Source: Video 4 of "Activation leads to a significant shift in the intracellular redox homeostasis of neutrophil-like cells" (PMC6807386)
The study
The authors put the redox sensor roGFP2 in the cytoplasm of human PLB-985 myeloid cells, differentiated them into neutrophil-like cells, and followed the sensor after adding PMA or bacteria.

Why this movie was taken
It is one of eight single-cell movies (Videos 2-9) from a live confocal recording; this one follows "Cell 3". Cells were mixed with IgG-opsonised E. coli expressing mCherry, about 100 bacteria per cell; no inhibitor is mentioned. roGFP2 is excited at 405 and 488 nm and read near 513 nm; a higher 405/488 ratio means a more oxidised probe. mCherry marks bacteria. The opening card shows a green field with cells 1-8 outlined (cell 3 in teal) and a plot of its ratio against time. The closing card shows ratiometric images at two times, with a false-colour scale from 0.1 (blue) to 1.0 (red). The layout between the cards is not known to us. Printed time: 19.5 to 29.97 min. The scale bar value is not clearly legible.

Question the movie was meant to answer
Does the probe ratio in this individual cell change in the presence of bacteria, and if so, when, how fast, and how does this relate to any contact or uptake?

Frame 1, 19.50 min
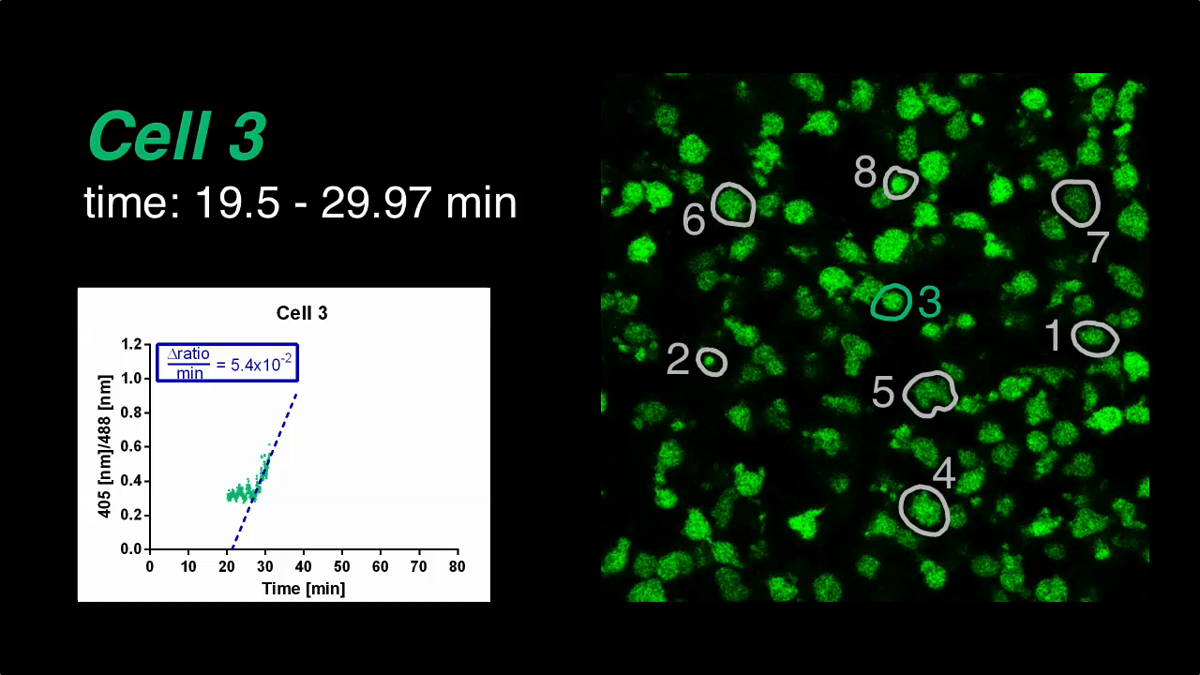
These neutrophil-like PLB-985 cells are equipped to bind IgG-coated bacteria through Fcγ receptors, wrap them in actin-driven membrane and seal them into phagosomes. In neutrophils, the same receptor signalling assembles the NADPH oxidase NOX2 on the phagosomal membrane, where it passes electrons from cytosolic NADPH to oxygen on the lumenal side. The superoxide formed there dismutates to H2O2, which can leak back into the cytosol, and myeloperoxidase can turn it into HOCl. Cytosolic roGFP2 senses the consequence: its two cysteines form a disulfide, usually in step with glutathione through glutaredoxin, though strong oxidants such as HOCl can oxidise it directly (PMC5839695). The experiment asks whether one cell's cytosol oxidises, and whether that follows contact or uptake.

This summary card shows a crowded population expressing the sensor unevenly; brightness alone does not report redox state. Cell 3 is small and compact, close to neighbours, and no bacteria are displayed, so contact cannot yet be judged. Its plot shows the cytosol holding a ratio around 0.3–0.35 from about 20 to 27 min, with brief bumps near 23.5 and 25.5 min that fall back, so reducing systems are probably keeping pace. Oxidation then sets in, reaching roughly 0.5–0.6 by 31 min, with a fitted slope of 0.054 per min. The trace ends still rising, without a plateau.

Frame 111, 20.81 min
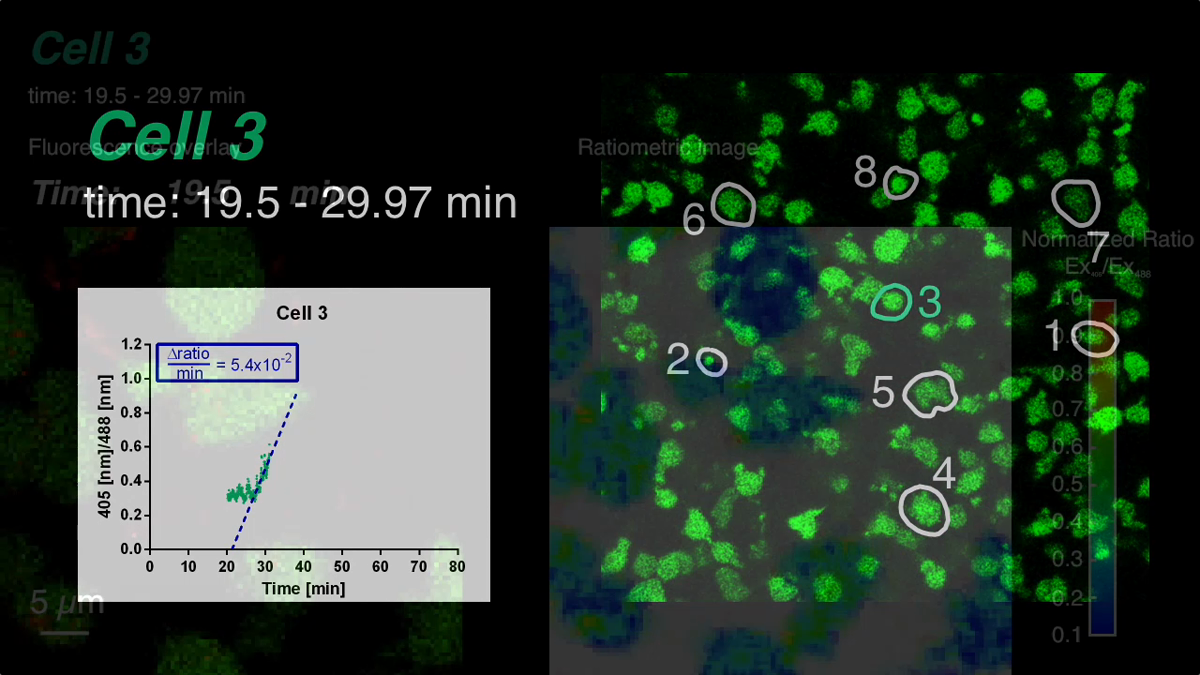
Cell 3's cytosol is at its pre-rise level at the start of the sequence, though this is probably not a fully reduced resting state. No biological time has passed, because the movie is only fading from the summary card into the recording and its own clock still reads 19.5 min. In the faint ratio view, the roGFP2 of the cell that is probably cell 3 lies near 0.3, which fits the flat early part of the plot. In the companion full-field recording most cells read about 0.16 in the first minutes after mixing and the typical cell about 0.33 by 19.5 min, so the population, and probably cell 3 with it, has already oxidised somewhat. NADPH-fed glutathione and thioredoxin systems probably hold it there.

Seen closer, this cell looks elongated and tapered rather than compact as I first described it, and it lies close to its neighbours. Faint mCherry specks suggest bacteria nearby, perhaps over the cell itself, but the fade is too weak to tell contact from uptake. If contact already exists, it has not yet triggered the plotted rise. The recording stops at 29.97 min, so it should catch only the early rise.

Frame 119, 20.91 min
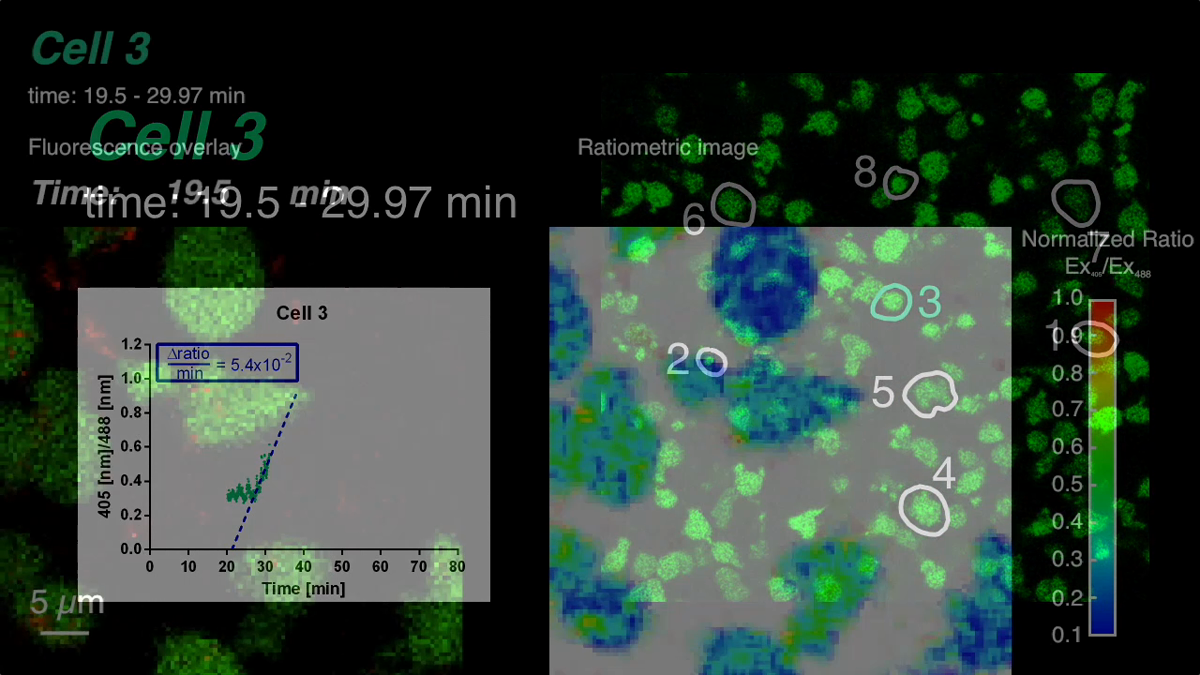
Cell 3 is still at its pre-rise baseline, and no biological time has passed: the recording's clock reads 19.5 min while the summary card fades. The clearer ratio view puts the tapered cell, probably cell 3, at about 0.2–0.35, close to the plot's flat start. The baseline is not uniform across the group. The round neighbour above sits lower, and the cell beside it appears somewhat higher, although the fading card adds false signal to some cells. If real, this spread could reflect differences in NADPH supply, glutathione reduction or earlier oxidant exposure.

A few mCherry specks now stand out at the margin of the tapered cell and over its body, with others between cells. Bacteria may therefore already be touching it, but a single optical view cannot separate attachment from a sealed phagosome. If contact exists, roughly seven minutes would still pass before the plotted rise, so contact alone does not promptly drive that rise in the bulk cytosol.

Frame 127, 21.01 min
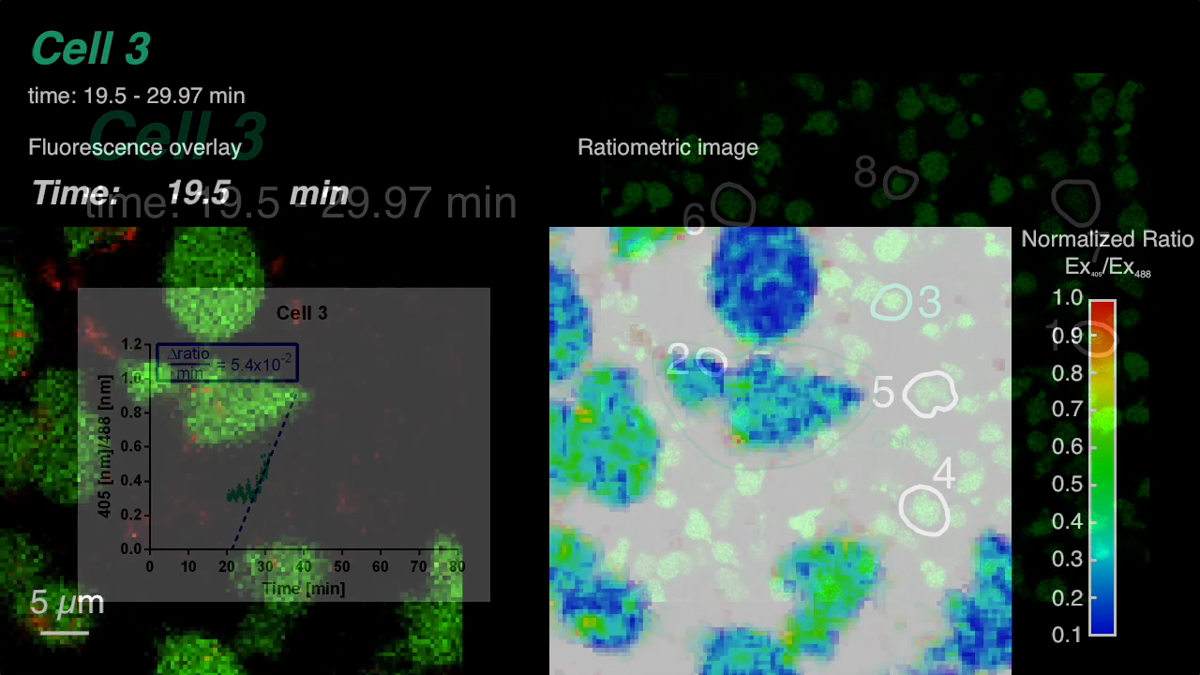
Cell 3's cytosol remains at its pre-rise baseline, and no biological time has passed, with the recording's clock still at 19.5 min. A faint ring now emerging around the tapered cell supports its identity as cell 3. With less of the card in the way, its roGFP2 reads mostly about 0.25–0.4, matching the plotted start better than my lower estimate; the apparent rise is the fade clearing, not oxidation. The round neighbour stays near 0.1–0.2 while the cells beside and below are patchier and higher, so the baseline spread looks real.

A few high-ratio pixels lie at cell 3's lower margin, close to an mCherry speck. They could mark oxidant leaking locally from a bacterial contact site or early phagosome, but thin-edge pixels carry little probe signal and give noisy ratios. If a bacterium is attached there, cytosolic reductants are probably still containing any oxidant, since the bulk of the cell sits well below those pixels.

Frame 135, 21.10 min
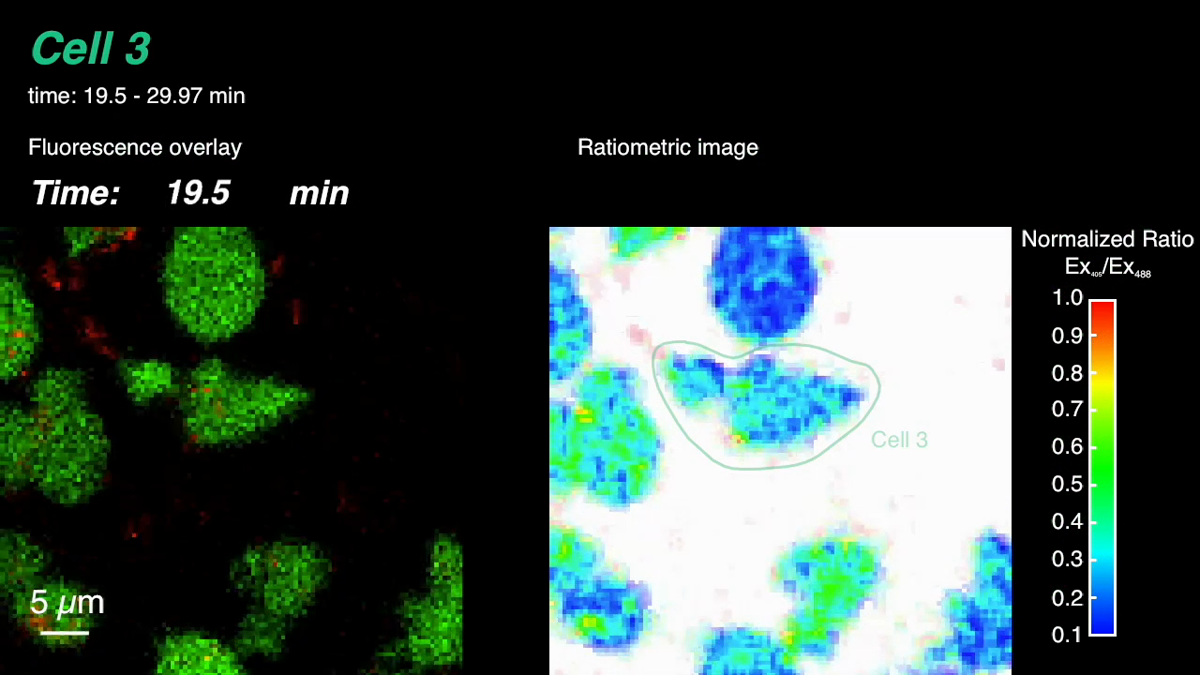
Cell 3's cytosol is still at its pre-rise level, and no biological time has passed: the recording's clock reads 19.5 min as the fade ends. The label now confirms that the tapered cell is cell 3. Its outline also takes in a small sensor-rich lobe, apparently joined by a narrow neck, which could be a protrusion or a small adjoining cell. Body and lobe both read about 0.3 although the lobe is brighter, so they share a similar redox state despite different amounts of probe in view. The round neighbour, at about 0.18, shows what a less oxidised cytosol looks like on this scale.

mCherry specks lie at cell 3's lower margin and over the broad half of its body, so bacteria are probably already in contact, though uptake is unproven. My earlier suggestion of oxidant leaking at the lower margin now looks weaker. Tinted specks also appear outside cells in the ratio view, near bacteria, where there is no cytosolic roGFP2, so bacterial signal could explain those pixels.

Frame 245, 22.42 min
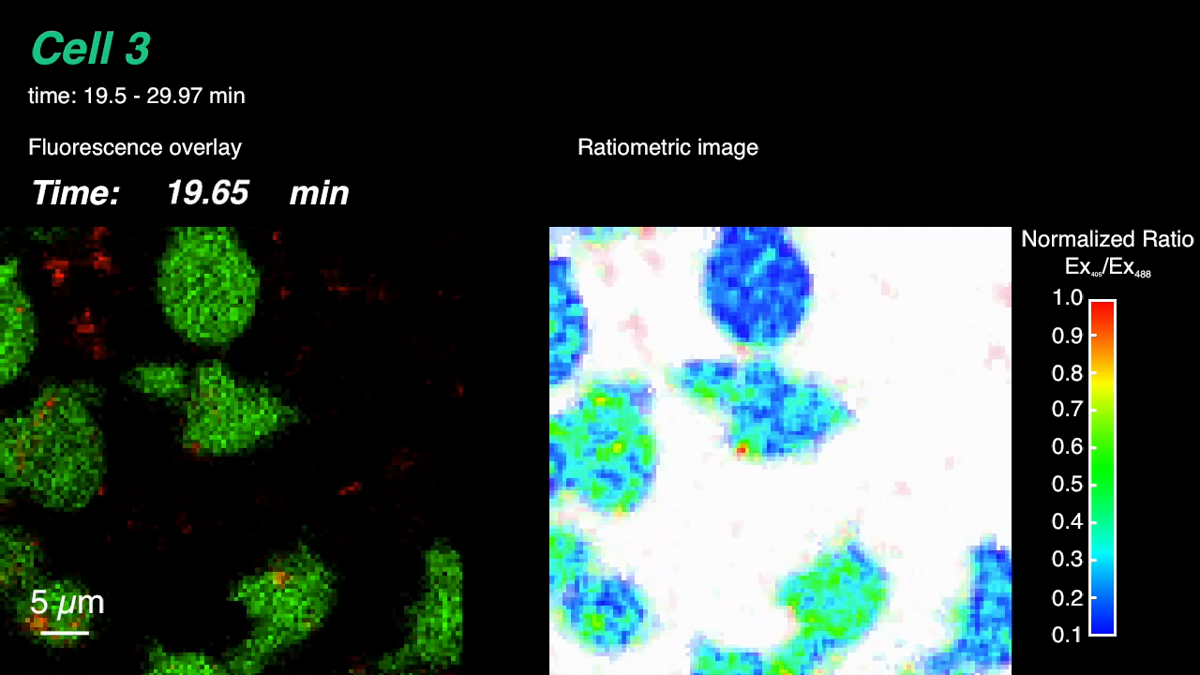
Cell 3 has started to move without a visible redox change. In the first nine seconds of real recording (clock 19.5 to 19.65 min), its tapered end draws in slightly and its lower margin bulges. The lobe flattens into a longer, thinner shape still lying against the body, so it is more likely a protrusion of this cell, though a separate neighbour is not excluded. Actin remodelling of the cortex probably drives this. Body and lobe still read about 0.2–0.35, so the shape change comes without bulk oxidation.

The mCherry speck at the lower margin stays with the cell while several bacteria between cells shift or leave the optical plane. This strengthens the case for attachment, perhaps through Fcγ receptors, but no enclosing cup or sealed phagosome is resolved. The few pixels there now reach about 0.9. Because tinted spots again mark bacteria outside cells, bacterial signal remains a likelier explanation than local oxidant.

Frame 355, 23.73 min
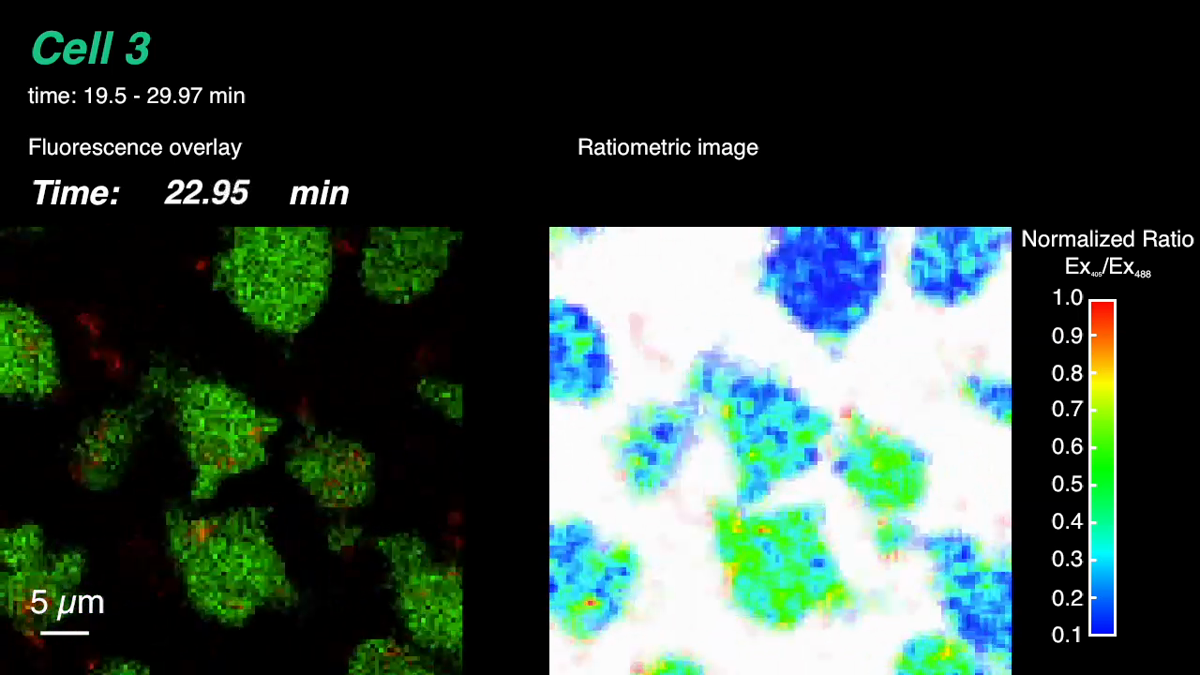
Cell 3 is remodelling its shape quickly while its redox state holds steady. Over 3.3 min of recording (clock 19.65 to 22.95 min) the early lobe merges into the body, which supports a protrusion, and the cell rounds up, later stretches out, then shortens into an angular body with narrow processes. Cycles of actin protrusion and myosin contraction probably drive this. At about 20.7–21.2 min a second sensor-bearing body, half to nearly as large, lies beside it, joined by a dim bridge, then separates and disappears within seconds. It comes and goes too fast for simple extension and retraction, so it is probably a neighbour, or another part of cell 3, crossing the focal plane. Bulk roGFP2 stays at about 0.30 throughout, so these movements do not oxidise the cytosol.

The earlier lower-margin speck and its high-ratio pixels do not persist as a distinct spot. Other mCherry specks repeatedly lie inside the outline, most strongly near 20.4 and 21.9 min, so bacteria may be attached or engulfed well before any rise, but no cup forms visibly.

The neighbour now below reads nearer 0.45–0.5, higher than before, while the round cell above stays near 0.17. Oxidation therefore seems to differ between cells, perhaps reflecting different bacterial loads, NOX2 activity or reducing capacity.

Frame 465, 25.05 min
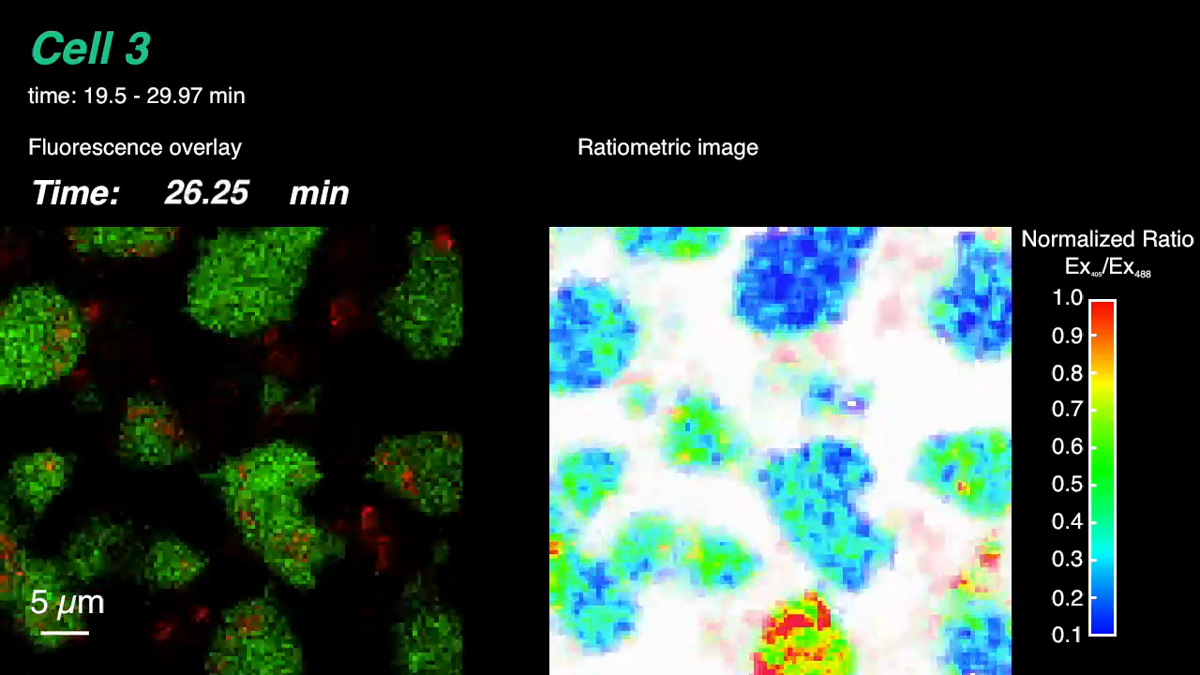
Cell 3 holds its cytosol at the pre-rise level, about 0.30, while it keeps crawling and slips partly out of the focal plane. From 22.95 to 26.25 min its angular body stretches, briefly meets or overlaps dim, elongated neighbours, then gathers into a broad, indented body with a lower lobe. Actin-driven crawling probably contributes, but whole neighbours vanish and reappear within half a minute, and between about 24 and 25.6 min cell 3 itself looks smaller and dimmer, so changing focus is showing different slices.

mCherry specks almost disappear from the cell during that out-of-focus spell, then return in the lower lobe and along one flank by 25.7–26.25 min. They are no more abundant than the specks seen inside the outline near 20.4 and 21.9 min, so their return probably reflects focus as much as new attachment, and no sealed phagosome is resolved. The lobe reads about 0.3 like the rest of the cell, so reductants probably contain any oxidant there.

A cell below now reaches 0.6–1.0, with mCherry specks over its upper part. It may be the neighbour seen earlier at about 0.47, but continuity is lost. Strong oxidation is therefore possible under these conditions, and cell 3 has not yet begun it.

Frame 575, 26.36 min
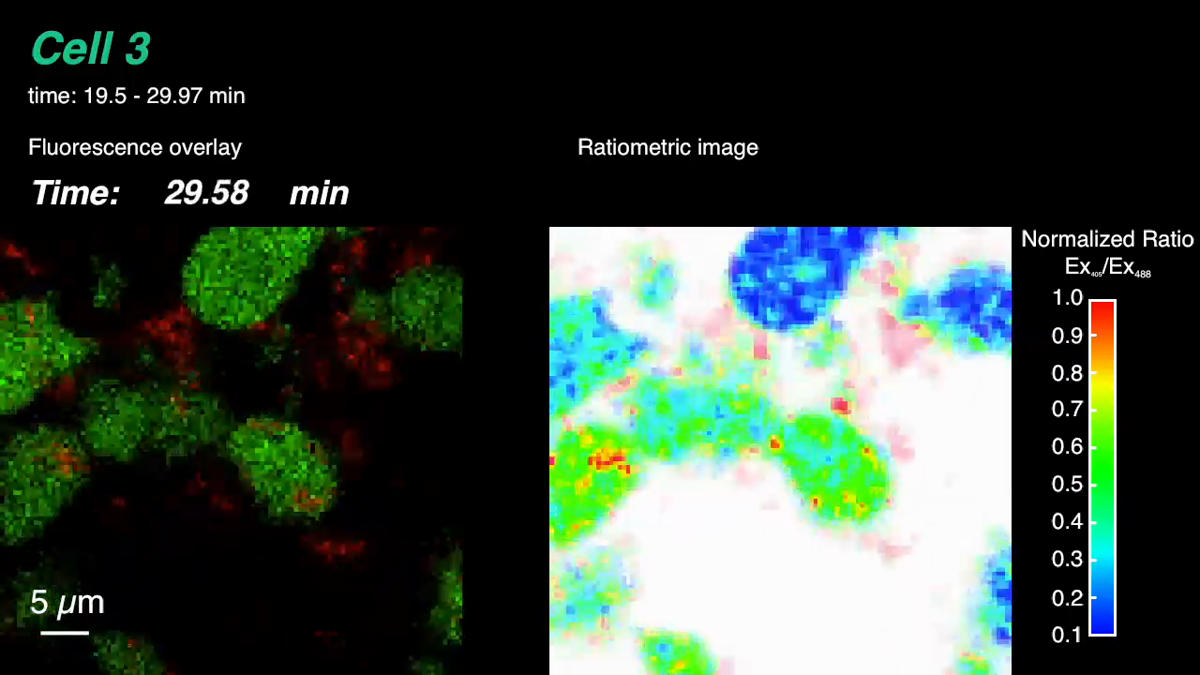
Cell 3's cytosol is now oxidising. Away from any mCherry speck its ratio stays near 0.27–0.29 until 26.9 min, lifts from about 27.0–27.3 min and reaches about 0.5 by 29.58 min, roughly 0.08 per min. The onset agrees with the plot, although the climb in these images is steeper than the fitted 0.054 per min. The round cell above stays at 0.18–0.20, which argues against a field-wide imaging drift.

Fresh bacterial contact brackets the rise. From about 26.9 to 27.9 min the cell's distal end meets an mCherry-bright cluster, and by 28.1–28.5 min a compact bright patch lies just inside that end. This looks like capture, though no cup is resolved. In PLB-985 cells fed opsonised zymosan, NOX2 built up on phagosomes within about 1 min after they sealed (PMC7751761), so a contact this close to the onset may be too late to have started it; bacteria already over the cell are equally good candidates. The rise appears far from the specks too, so oxidant probably diffuses quickly and gradually overtakes glutathione-dependent reduction. Pixels beside specks read higher even before the rise, so scattered high pixels may be partly bacterial signal.

The cell meanwhile crawls, stretches and compacts into an oval. Its thin processes reach a dimmer, bacteria-bearing neighbour near 27.4–27.6 min and the two touch more broadly from about 28.4 min, so contact narrowly follows the onset. Another bacteria-bearing neighbour also oxidises, reaching about 0.5–0.7.

